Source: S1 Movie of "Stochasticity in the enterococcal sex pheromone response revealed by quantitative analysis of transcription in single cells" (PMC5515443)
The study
The authors examine how individual Enterococcus faecalis donor cells respond to the peptide sex pheromone cCF10 ("C"), which controls transfer of the antibiotic resistance plasmid pCF10. They use transcript labelling in fixed cells, a GFP reporter in live cells, and a mathematical model.

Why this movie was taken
It is the live-cell reporter time lapse, allowing the same cells to be followed after C is added. The cells carry pCIE-GFP, in which gfp replaces the conjugation genes behind the pheromone-controlled promoter region of pCF10. The host described in the methods is JRC104, which makes no C itself. Cells sit on poly-D-lysine-coated glass. Blue: Hoechst 33342 (DNA), marking cells. Green: GFP from the reporter. Single panel, confocal, 63x objective; the methods describe ten z-planes 0.26 µm apart, flattened, taken every 10 min from 40 to 150 min after C. The caption does not give the C dose (the related figure uses 5 ng/ml), and whether the movie follows exactly this timing is unsure. No clock or scale bar is visible in the frames supplied.

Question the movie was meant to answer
Does reporter GFP signal change in individual cells after C is added, and if so when, and how do cells compare with one another?

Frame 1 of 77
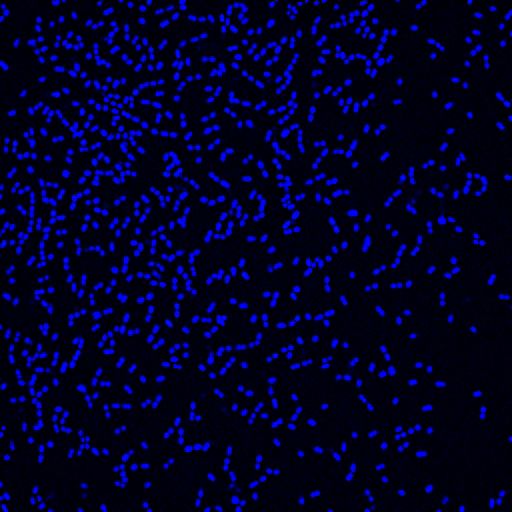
These are *Enterococcus faecalis* donor cells, and their pheromone switch has produced almost no GFP yet. Hoechst marks the DNA of about a thousand cells lying singly, in pairs and in short chains, as expected for a coccus whose daughters often stay attached after division. Cells are crowded on one side of the field and sparse on the other, so neighbours at different densities can be compared.

From other work, C is imported through PrgZ and the Opp permease and acts on the repressor PrgX, which relieves repression of the prgQ promoter. The plasmid-encoded peptide I enters by the same route and strengthens repression; the two may compete during import as well as at PrgX (PMC5552905). Longer transcripts then reach the conjugation genes, replaced here by gfp. Because the host makes no C of its own, induction should depend on the added peptide.

The experiment asks whether genetically alike cells sharing one dose switch together or separately. No cell looks GFP-positive at this display setting, although one in the moderately crowded region sits faintly above the rest, at about three times the median. A dark cell need not have a silent promoter. If this image was taken 40 min after C, transcripts could already be present while GFP is still being translated, folded and matured.

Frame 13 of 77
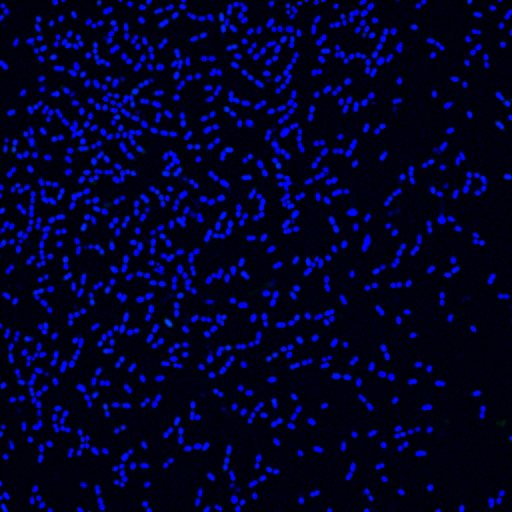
A minority of donor cells have now accumulated detectable GFP, the first clear sign in this movie that the pheromone-controlled promoter has been read through into the reporter. This is the second of the distinct images, so probably about 50 min after C. One cell in the moderately crowded region is far ahead, roughly six times the typical cell, and about a fifth of the attached cells carry a weak signal, while most neighbours, including some touching them, barely differ from background. Hoechst labels nearly every cell, so dye bleed-through would not pick out so few. The tiny rise shared by practically every cell may be an imaging offset and is not evidence that all have switched.

Most cells have kept their positions, so the responders are cells seen earlier without clear GFP. Since they presumably met similar C, the difference probably lies within them: how many peptides each imported, its ratio of PrgX to plasmid copies, or its level of competing I. At nanomolar doses such numbers can be small enough for chance to matter. Differences in GFP maturation could also contribute.

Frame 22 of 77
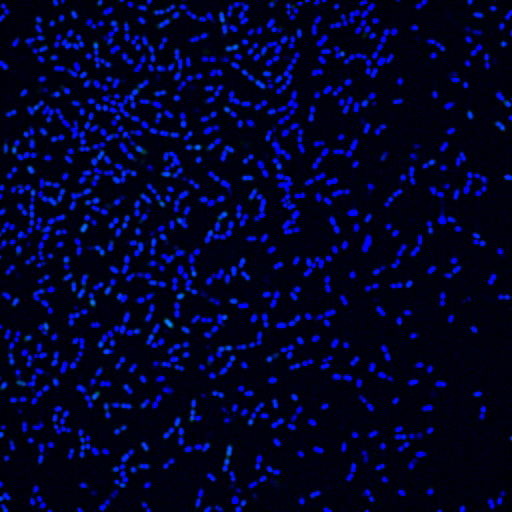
The response is spreading through the donor population while the early responders keep accumulating reporter. Many cells that showed no GFP before now carry a weak to moderate signal, and the cell that led earlier has nearly doubled its GFP and is still the strongest of those that could be followed. Cells therefore seem to join at different times and then build up GFP, rather than flickering on and off. Because GFP is usually stable, its level sums past expression and does not show that the promoter is still active.

A few strong and undetectable cells sit side by side within the same short chains. Touching cells are nevertheless somewhat more alike in GFP than chance pairs, whereas cells only slightly farther apart are not. Chain neighbours are probably recent sisters, so they may share inherited PrgX, I or plasmid number, with chance separating some of them; optical blur between touching cells could add to the likeness. Positive cells are commoner on the crowded side, but some at the sparse edge respond too, so crowding is not required. Uneven focus or illumination could contribute to that gradient.

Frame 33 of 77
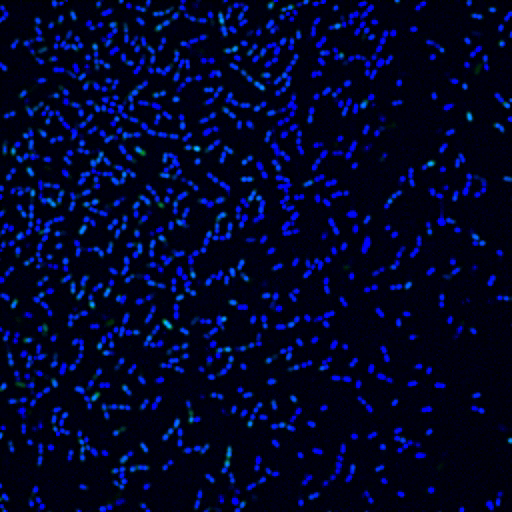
The donor population is still building up reporter, but cells accumulate it at very different rates, so the spread between them is widening. The early leader in the moderately crowded region and several other early responders have gained more GFP, while many neighbours on the crowded side have risen only to a weak level. Some cells, especially toward the sparse edge, still show none. The response now looks like a broad range with a strong minority rather than two clean classes, which would fit differences in both when the promoter switched on and how strongly it was then transcribed.

Chains show little obvious growth, so division is probably diluting GFP only slightly. Cells also stay dispersed: in wild-type pCF10 the induced genes include the adhesin PrgB, which clumps cells, but here gfp replaces them.

A few GFP-bearing cells carry little Hoechst; they may be poorly stained, out of focus or loosely attached, so Hoechst does not count every responder equally.

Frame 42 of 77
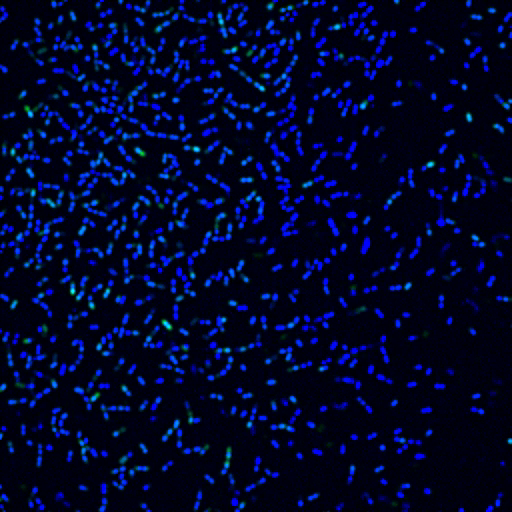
The attached donors keep adding reporter at an undiminished pace: the average cell gains about a quarter over what is probably a single 10 min step, and most GFP-bearing cells rise. The overall order among cells is nearly unchanged, but the early leader has been joined at the top. A crowded-side cell and a two-cell body more than double their peak GFP. That jump is far above the usual gain, so it could be strong expression or a bright cell settling against them. Many cells toward the sparse edge remain without detectable GFP. That persistence argues against simple lateness in every cell. Some probably never cross the threshold at which C outcompetes I, or have lost expression capacity, though slow, sub-detection accumulation is still possible.

The population on the glass is also turning over. In the sparse region a short chain has left, and several faint cells have appeared where there were none, some carrying GFP with little Hoechst. These are probably cells settling from the medium or lying loosely attached; their weak Hoechst may reflect poor focus or dye diluted by growth. A newly seen GFP-positive cell is therefore not necessarily a newly induced one, so switching times are safest read from cells that stay put.

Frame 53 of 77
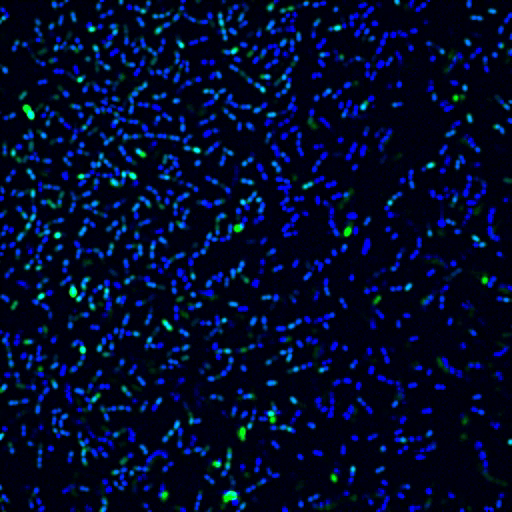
The donor population now includes a few very strong responders, while the order among cells that stay put remains largely the same. On the crowded side the pair and the other cell that had jumped earlier have become so bright that they reach the display limit and spread wider than the early leader, which gains only about a quarter and also nears that limit. Brightness therefore no longer ranks the strongest cells reliably. Their promoters were probably still being transcribed recently, although maturation of earlier GFP or a bright cell lodged beside them could contribute. Most other GFP-bearing cells rise as well, by about a third, while many cells on the sparse side still show none. One crowded-side responder is lengthening, a sign that attached, stained cells can grow while making GFP.

Some of the other brightest cells are arrivals: they appear at previously empty spots, and a couple came and went within the interval. Chains without GFP also settled, so the incoming cells are mixed too. Most strong arrivals carry little Hoechst, perhaps because growth diluted the dye; poor staining is also possible. Their GFP shows that strong expression occurs, but not when they switched on.

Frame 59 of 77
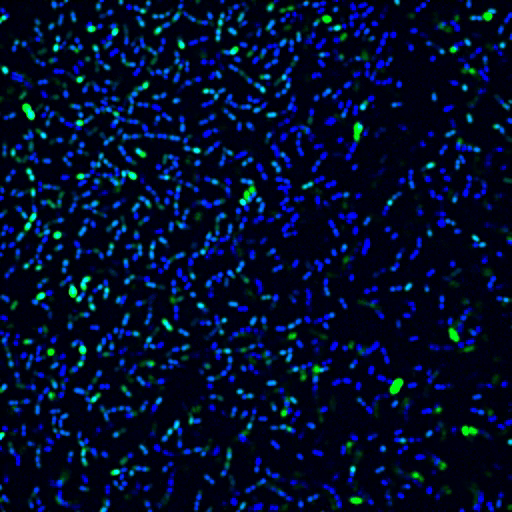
On the sparse side the brightest responders are now mostly transient visitors, while the attached donors go on adding reporter. There, several very bright cells and pairs sit where there were none, and essentially all the bright arrivals from the last note have gone. Many attached neighbours there, with strong Hoechst, remain without GFP or barely changed. The new bodies occupy spots that were empty one image earlier, so they were probably induced elsewhere and then settled.

Most arrivals show little Hoechst, though a few are clearly stained. One guess is that they kept growing in the medium, diluting the dye while making GFP freely, whereas DNA-bound Hoechst or repeated illumination holds back attached cells. If so, the residents understate the response. Their large outline may be partly saturation.

Among cells that stayed put, most GFP-bearing ones brighten, typically by about 15%, and a few on the crowded side gain much more; the strong pair there persists. Some of these residents have one Hoechst-rich half and one Hoechst-poor half filled with GFP. That would fit growth in place diluting the dye, though a half tilted out of focus could look similar. Induction is still unequal among residents, apart from turnover.

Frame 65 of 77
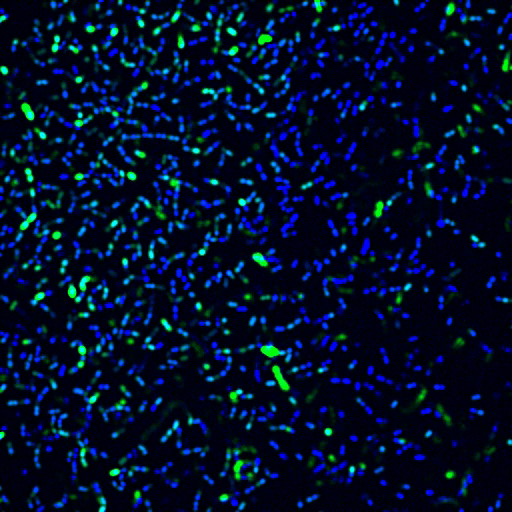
The donors that stay put on the crowded side are still adding reporter at this late stage, though the typical gain is the smallest so far: the strong pair persists, and several single cells and chain members around it have clearly brightened. A crowded-side responder that had been lengthening is now two distinct, bright bodies, both with Hoechst, so attached and stained donors can grow, apparently divide and express the reporter together, although attachment or dye could still slow them. Many residents on the sparse side remain without detectable GFP and keep their shape, so the population keeps spreading apart.

The intense visitors have turned over almost completely. Most of the earlier ones are gone, and others now sit at new places, including an elongated one that is probably a short chain. Faint streaks nearby are probably loose cells moving during the z-stack, since *E. faecalis* does not swim.

The arrivals are mixed in their staining: one newly seen round cell carries strong GFP and clear Hoechst, so dye dilution by growth cannot account for every strong arrival.

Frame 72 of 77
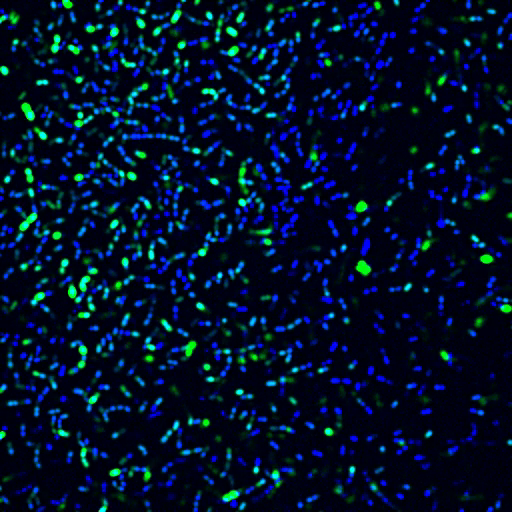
The attached donors are still gaining reporter, and the average gain is at least as large as at any earlier step. On the crowded side many residents, including chain members, brighten further, typically by about a tenth, and a minority gain much more. Clear losses among bright cells that stayed put are few and could come from focus. From other work, accumulating I eventually shuts the induced promoter down again (PMC5552905). No plateau marks such a shutdown here, but stable GFP would hide it, so these cells may be transcribing still or merely retaining and maturing earlier protein.

On the sparse side, moderate responders keep their signal while nearby residents remain without detectable GFP. Two very intense bodies now lie among them at previously empty spots, and one has a lobed outline, probably several cocci held together. Meanwhile, the intense pair that had been there is gone, yet its GFP-negative neighbours remain, so it probably detached rather than lost GFP. The brightest signals on this side therefore mostly report exchange of loose cells, whereas the residents show the persistent inequality in response.

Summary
These *E. faecalis* donors read the peptide C through an intracellular switch. From other work, imported C relieves PrgX repression of the prgQ promoter, while plasmid-encoded I opposes it (PMC5552905); here gfp replaces the conjugation genes. No clock is visible, but the 77 frames hold exactly twelve distinct images, each repeated, which matches one every 10 min from 40 to 150 min. The times below assume that.

Almost no GFP is visible at frame 1 (about 40 min). About a fifth of the cells that could be followed are weakly positive by frame 13 (about 50 min), and about half by frame 22 (about 70 min). Residents then accumulate GFP steadily but unequally through frames 42 (about 100 min), 59 (about 130 min) and 72 (about 150 min), without a plateau. By the end roughly three quarters are clearly positive, while about one in six stays at background. The order among residents changes little between successive images, although later risers overtake the early leader. At least one crowded-side responder lengthens and becomes two bodies. Very bright, loosely attached cells come and go, mostly on the sparse side, so residents give the safest histories. Stable GFP records accumulated expression, so promoter shutdown by I cannot be seen.

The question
Yes: reporter GFP rises in individual resident cells after C, but not equally. It is barely detectable in frame 1, clear in a minority by frame 13, spreads by frame 22, and keeps rising through frames 42, 59 and 72. Cells differ in onset and brightness, even within one chain. Responders form a broad range, with a smaller group beside it that never rises above background.

The movie answers this partly. Heterogeneity and steady accumulation are clear. Promoter onset is not, because GFP lags transcription and images are about 10 min apart. Fractions come from the less than half of the cells that could be followed throughout, and the brightest cells reach the display limit. Without a no-C control here, dependence on C rests on the host making none.

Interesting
1. Non-responders cluster in space: about 5% of residents on the crowded side but more than a quarter on the sparse side. Crowding itself is a poor explanation, because local density does not predict GFP within either half, and the sparsest outer edge responds better than the denser band beside it. Very bright visitors in that band argue against dim illumination. In pCF10 populations, response follows the recipient-to-donor ratio rather than total density (PMC7449403). Confidence is high in the pattern, low in the cause; patches of inactive or plasmid-free cells are possible. Test: add a constitutive reporter and a viability marker.

2. Many of the most intense cells on the sparse side are newly arrived, often with weak Hoechst. Attachment, DNA-bound dye or illumination might limit residents, or growth in the medium might favour expression. Confidence is high that they arrive, low on why; bright residents, an apparently dividing one, and Hoechst-rich arrivals argue against one simple rule. Test: compare planktonic and attached cells, with and without Hoechst and illumination.

3. Touching cells resemble each other modestly, and this fades within a cell length or two, yet some chains mix bright and dark members. Inherited PrgX, I or plasmid number may keep sisters partly alike while chance separates them. Confidence is moderate in the pattern, since blur could add to it, and low in inheritance. Test: track lineages with a plasmid-copy marker and compare sisters with unrelated neighbours.

